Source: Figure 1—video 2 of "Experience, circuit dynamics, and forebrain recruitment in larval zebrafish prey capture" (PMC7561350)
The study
The authors compare sibling zebrafish larvae fed either live paramecia or inert food flakes at 5 and 6 days post-fertilization (dpf). They then test hunting behaviour and brain activity to ask whether and how earlier experience of live prey matters.

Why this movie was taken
It is an example from the virtual prey assay. A 7 dpf larva, seen from above, is held in low-melting agar around the swim bladder only, leaving the eyes and tail free. Small dots (1 mm across, light gray to black on white) are projected at eye level on a screen about 10 mm in front of the fish and move left or right at 30 degrees/s, for 3 s per trial. There is no fluorescent marker; it is a grayscale camera view under red LED side light, single panel, head towards the top. The assay was recorded at 250 frames/s; playback speed is not stated, and the frames shown have no clock or scale bar. Which diet group this fish had, and the dot contrast and direction, are not stated. The screen and dots are not visible in the frames checked.

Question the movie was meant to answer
What, if anything, do the eyes and tail of a partly restrained larva do during presentation of small moving dots?

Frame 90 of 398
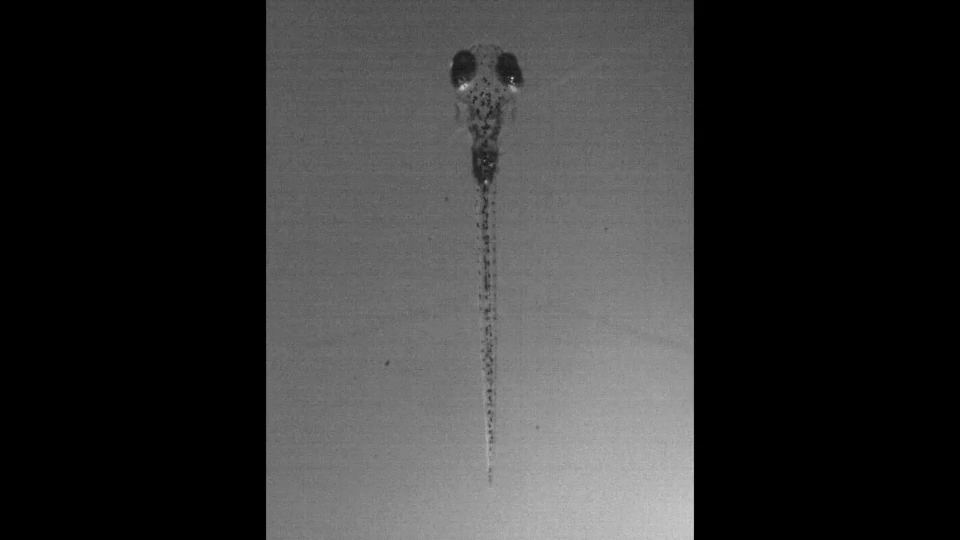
The larva is quiet as the stimulus begins, without the strong eye convergence or tail bend that would mark a hunting response. Both eyes lie at the sides of the head with their front ends tilted modestly toward the midline, the left by about 23° and the right by about 27°, so they subtend roughly 50° together. The trunk and tail form a nearly straight line, so the left and right axial muscles are not producing a visible bend.

At 7 dpf, zebrafish hunt by sight. In other work, retinal ganglion cells carry small-moving-object signals to the optic tectum and pretectum, which recruit hindbrain and spinal motor circuits. Extraocular muscles then swing both eyes nasally, enlarging the binocular field ahead, while axial muscle contractions turn the fish toward prey. Convergence is a useful sign because hunting routines begin with it and high vergence is then held throughout prey tracking (PMC7618497).

The assay probes this sensorimotor pathway: agar holds the body at the swim bladder, behind the head, leaving eyes and tail free to report the fish's decision. The title card just before this clip says the stimulus appears at onset and moves left, so this posture is the starting state of a presentation, although the dot itself is out of view.

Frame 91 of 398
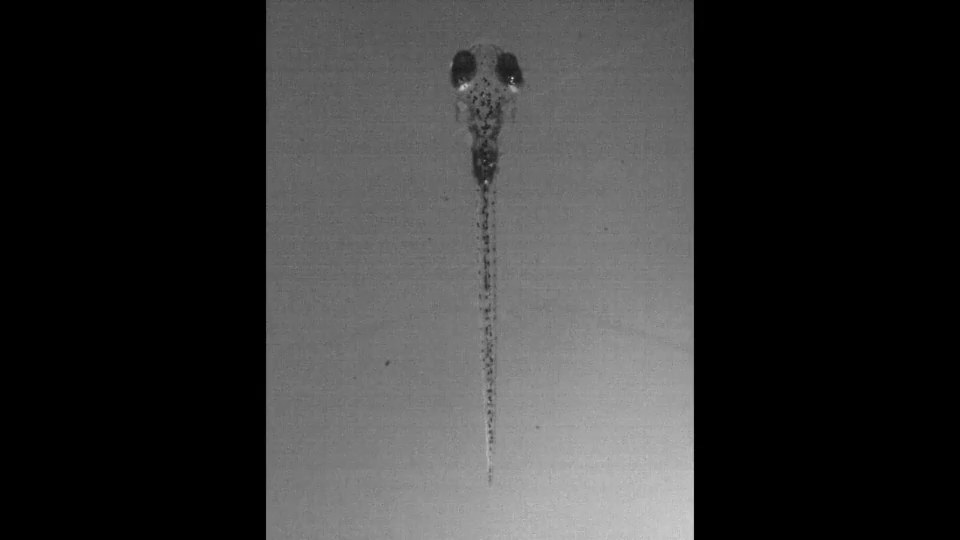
The larva stays at rest: both eyes keep the same modest angle and the tail stays straight to its tip, so neither a convergent eye movement nor a swim bout is under way.

This frame adds to the earlier still because the clip is labelled full speed and its 89 frames fit one 3 s trial, which puts neighbouring frames about 34 ms apart. In other work, larval tail beats cycle within tens of milliseconds, so a vigorous bout would usually shift the tail tip noticeably between them, and the spinal swimming circuits are probably not driving one now. The eyes are informative too. Larval saccades run at several hundred degrees per second (PMC7618497), so a large convergence would show within a frame or two, and only a slow drift could still be hidden.

Stillness doesn't show that the visual system is silent: with a stimulus announced from onset, the retina and tectum may already be responding to the dot without having triggered movement.

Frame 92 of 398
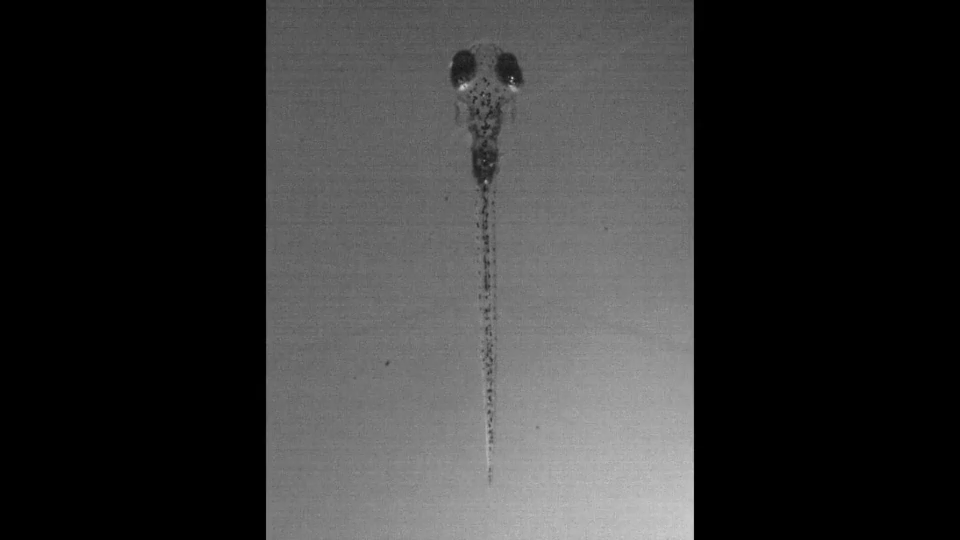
The larva is still holding its resting posture: neither eye has rotated visibly toward the nose, and the tail remains straight to its tip. The faint structures beside the head, probably the pectoral fins, also stay in place, so no fin movement accompanies the still tail.

The straight tip is useful here because, in other work, the J-turns larvae use to orient toward prey bend mainly the far end of the tail, to one side only (PMC3281131). No such bend is visible, so the axial muscles there are probably not being driven unevenly enough to begin an orienting turn. These three frames cover less than a tenth of a second after the announced stimulus onset, too little to tell a fish that has not yet responded from one that will not respond.

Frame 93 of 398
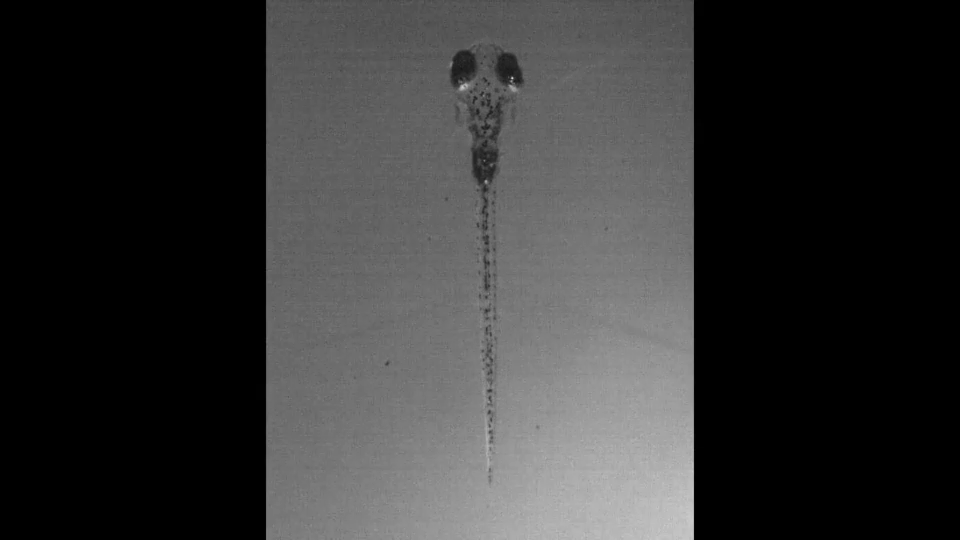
The larva did not visibly move over this interval: the eyes keep their modest inward tilt, and the tail lies along the same line out to its tip. The rows of pigment cells along the tail hold their alignment, so the axial muscles beneath them are not producing even a slight visible bend.

This extends the rest seen in the earlier frames to about 0.1 s after the stimulus is said to appear, while a dot at 30°/s would have swept only some 3°. The straight tail shows that any motor drive to the two sides is too weak or too balanced to bend it, while the steady eyes suggest the extraocular muscles are simply holding gaze. Whether the tectum and pretectum are already receiving a dot signal that falls short of triggering a hunt remains open, because nothing here reports neural activity.

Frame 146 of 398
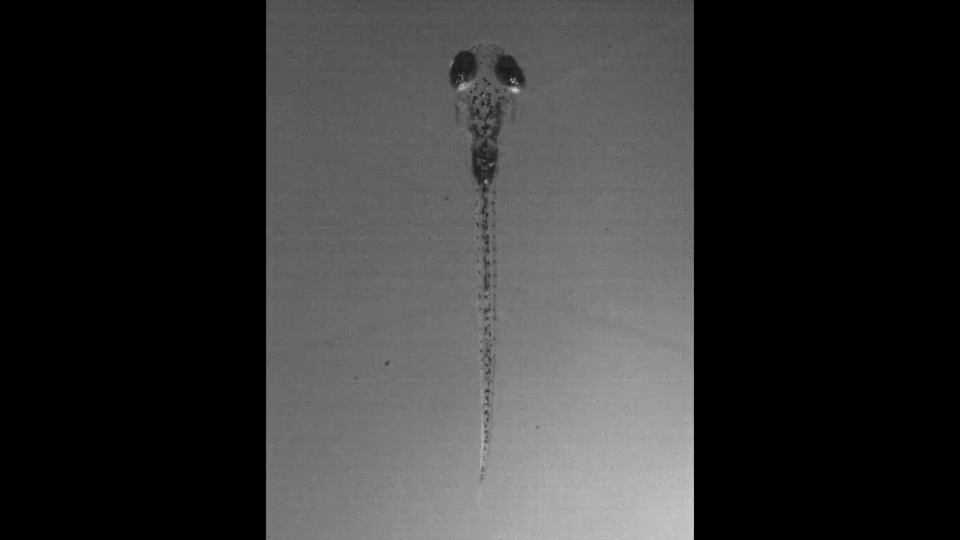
The larva has begun what looks like a hunting response and is still holding its eyes converged. It stayed still for about 0.8 s after the stimulus appeared. Then within about two frames both eyes swung toward the nose, followed within a frame by a leftward bend of the tail. The left eye went from about 23° to 35° and the right from about 27° to 48°, so the angle between them rose from about 50° to over 80°. It has eased only to about 78° by now.

Both medial recti, driven by oculomotor neurons, probably pulled the eyes nasally and are now holding them there. In other work, such a sustained convergence opens nearly all hunts, and the eye opposite the target rotates more (PMC6557330). The larger right-eye turn therefore fits a target on the left, the direction the dot is said to move.

The tail bent in its far half to third, the tip swinging repeatedly to about a quarter of the tail's length on the left and never crossing to the right. It stayed deflected for roughly 0.6 s and has now almost straightened. That one-sided, distal, prolonged bend matches a J-turn. A spontaneous convergence remains possible in a single trial, but the timing and direction make prey detection the likelier cause.

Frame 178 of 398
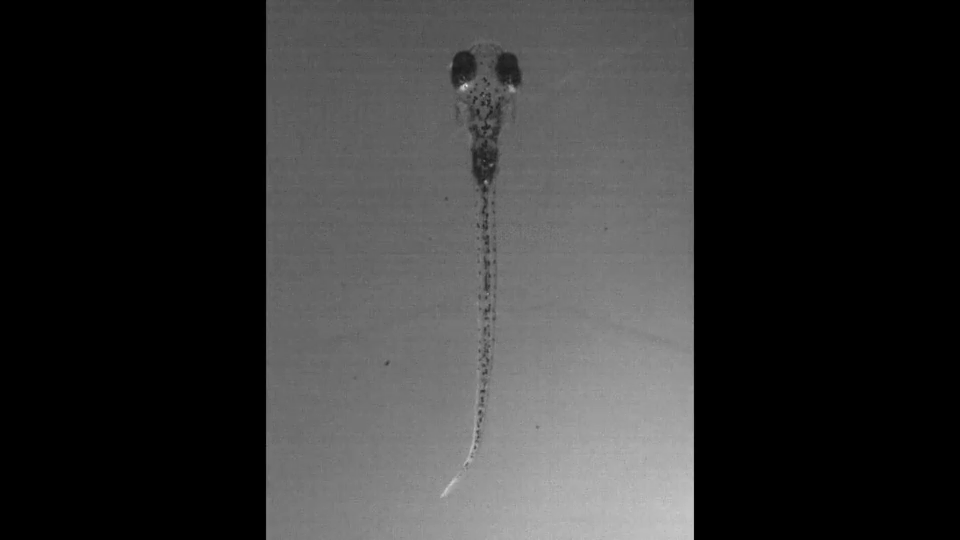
The larva ends its converged state here and bends its tail hard to the left as it does so. Both eyes held near 74° of vergence until about 2.6 s into the trial, with the tail almost straight. Then, within about six frames, both rotated back toward the ears, leaving about 41° between them, less than at rest. The left eye moved first, returning to about 18° and settling near 22°, while the right fell in steps from about 40° to 19°.

As the eyes diverged, the tail made its largest bends. They begin nearer the trunk than in the earlier bout, about two fifths of the way along the free tail, and the first curls the tip beyond a right angle and about a third of the tail's length to the left. Several shallower left bends follow, shrinking toward the end without a swing to the right. Left axial muscles over more segments are probably being driven in bursts, with recoil or weaker right-side contraction giving each return.

In other work, larvae make divergent saccades after a strike or when they abandon prey (PMC7618497), and an aborted hunt often ends with a bout that fails to pursue the target as vergence falls (PMC6557330). Abandonment is therefore a good reading, and the restrained fish could never have reached its dot. The bend could instead be a last turn after a dot now far to the left, or a struggle against the agar.

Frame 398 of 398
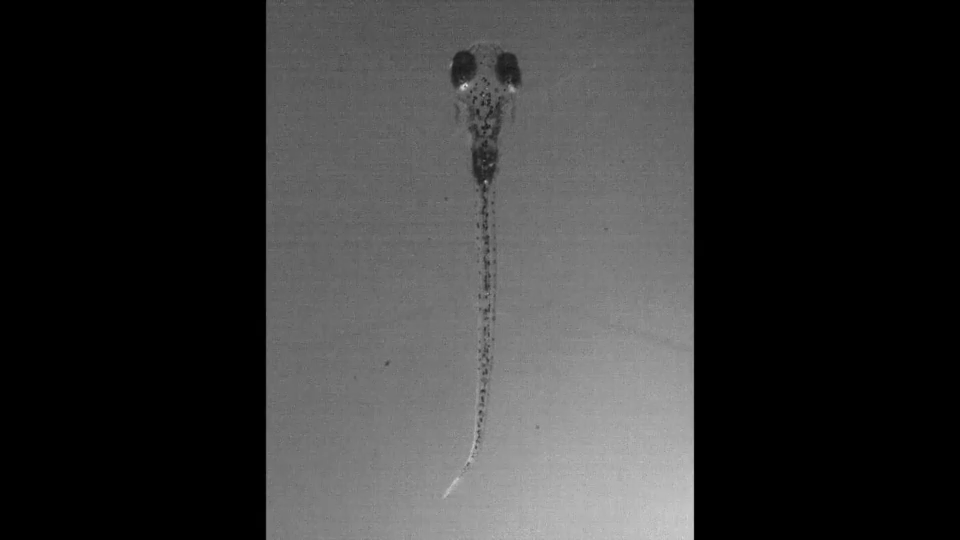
The larva does nothing new in this stretch: after a card reading "0.5 speed", the same trial is shown again at half speed. The closing left bend, with the eyes back near 20° each, is therefore the end of the bout already described and not a repeated motor pattern.

The slower pass samples the behaviour about twice as finely and so clarifies its order. The eyes start to rotate nasally one or two of these frames, roughly 17-34 ms, before the tail clearly bends. That short lead fits other work on tethered larvae, where convergence and tail movement are usually paired about 12 ms apart (PMC6783268), as if one hunting command reached oculomotor and spinal circuits nearly together.

Each bout also resolves into several separate left bends, so left axial muscles were probably activated in bursts on top of a leftward bias and not in a single sustained contraction. The tail never swings clearly to the right. At the end, the eyes begin to diverge at about the moment the tail starts its largest bend, so leaving the converged state and making that bend look like parts of one action. The probable pectoral fins show no clear beat in either bout, though they are faint.

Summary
Zebrafish larvae hunt by sight. In other work, small moving targets activate retina, tectum and pretectum, which recruit eye muscles and hindbrain-spinal tail circuits. Here agar holds the body while eyes and tail stay free, and a title card says the stimulus appears at onset and moves left.

The clip shows one trial, at full speed in frames 90-178 and again at half speed in 223-398. Its 89 full-speed frames fit a 3 s trial, about 34 ms each, and the times below assume this. The larva rested for about 0.8 s with a straight tail and roughly 50° between its eyes. At frames 115-116 both eyes swung nasally, taking vergence above 80°, and the far tail bent repeatedly to the left for about 0.6 s. The eyes then stayed converged, easing to about 74°, while the tail straightened. From frame 167, about 2.6 s in, both eyes diverged to about 41° as the tail made its largest left bends. High vergence lasted about 1.7 s.

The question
The movie answers this well for one trial. During the presentation the larva made a sustained two-eyed convergence with a one-sided, distal tail bend. Together these are the signature of hunting onset and a J-turn, as reported for tethered larvae shown virtual prey (PMC4281881, PMC6783268). The right eye turned further than the left and the tail bent left, both fitting a target on the left, where the dot was said to go. The later divergence with a stronger bend resembles the end of an abandoned hunt, though a final turn toward the dot or a struggle would also fit.

The dot is never in view, so the link to it rests on the card and on timing and direction, and larvae also converge spontaneously at times. There is no blank trial here, nothing reports neural activity, and one fish of unstated diet cannot show an effect of experience.

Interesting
1. The two tail bouts differ. The first bends the far half to third of the tail with the eyes converged, while the second starts nearer the trunk, about two fifths of the way along the free tail, and curls the tip beyond a right angle as the eyes diverge. Spinal circuits may recruit different sets of left motor neurons in hunting turns and in disengagement, although the thin tip is also more flexible. I am confident of the difference, but not of its cause. Segmental tail tracking with calcium imaging of motor neurons could separate drive from mechanics.

2. The eyes converge unequally, the right by about 21° and the left by about 12°, and on diverging the left returns before the right. In other work the eye opposite the target rotates more (PMC6557330), so the asymmetry probably aims gaze left as well as widening the binocular field. I am confident of the asymmetry and moderately sure of its meaning. Mirror-image trials with rightward dots should reverse it.

3. The probable pectoral fins show no clear beat during either bout. In free-swimming larvae J-turns usually involve the fins, but variably, and the tail drives the turn (PMC3281131). Fin and tail drive may be separable here, or the agar may limit the fins. They are faint, so confidence is low. Higher-magnification fin tracking during one-sided bends and ordinary swims would test it.

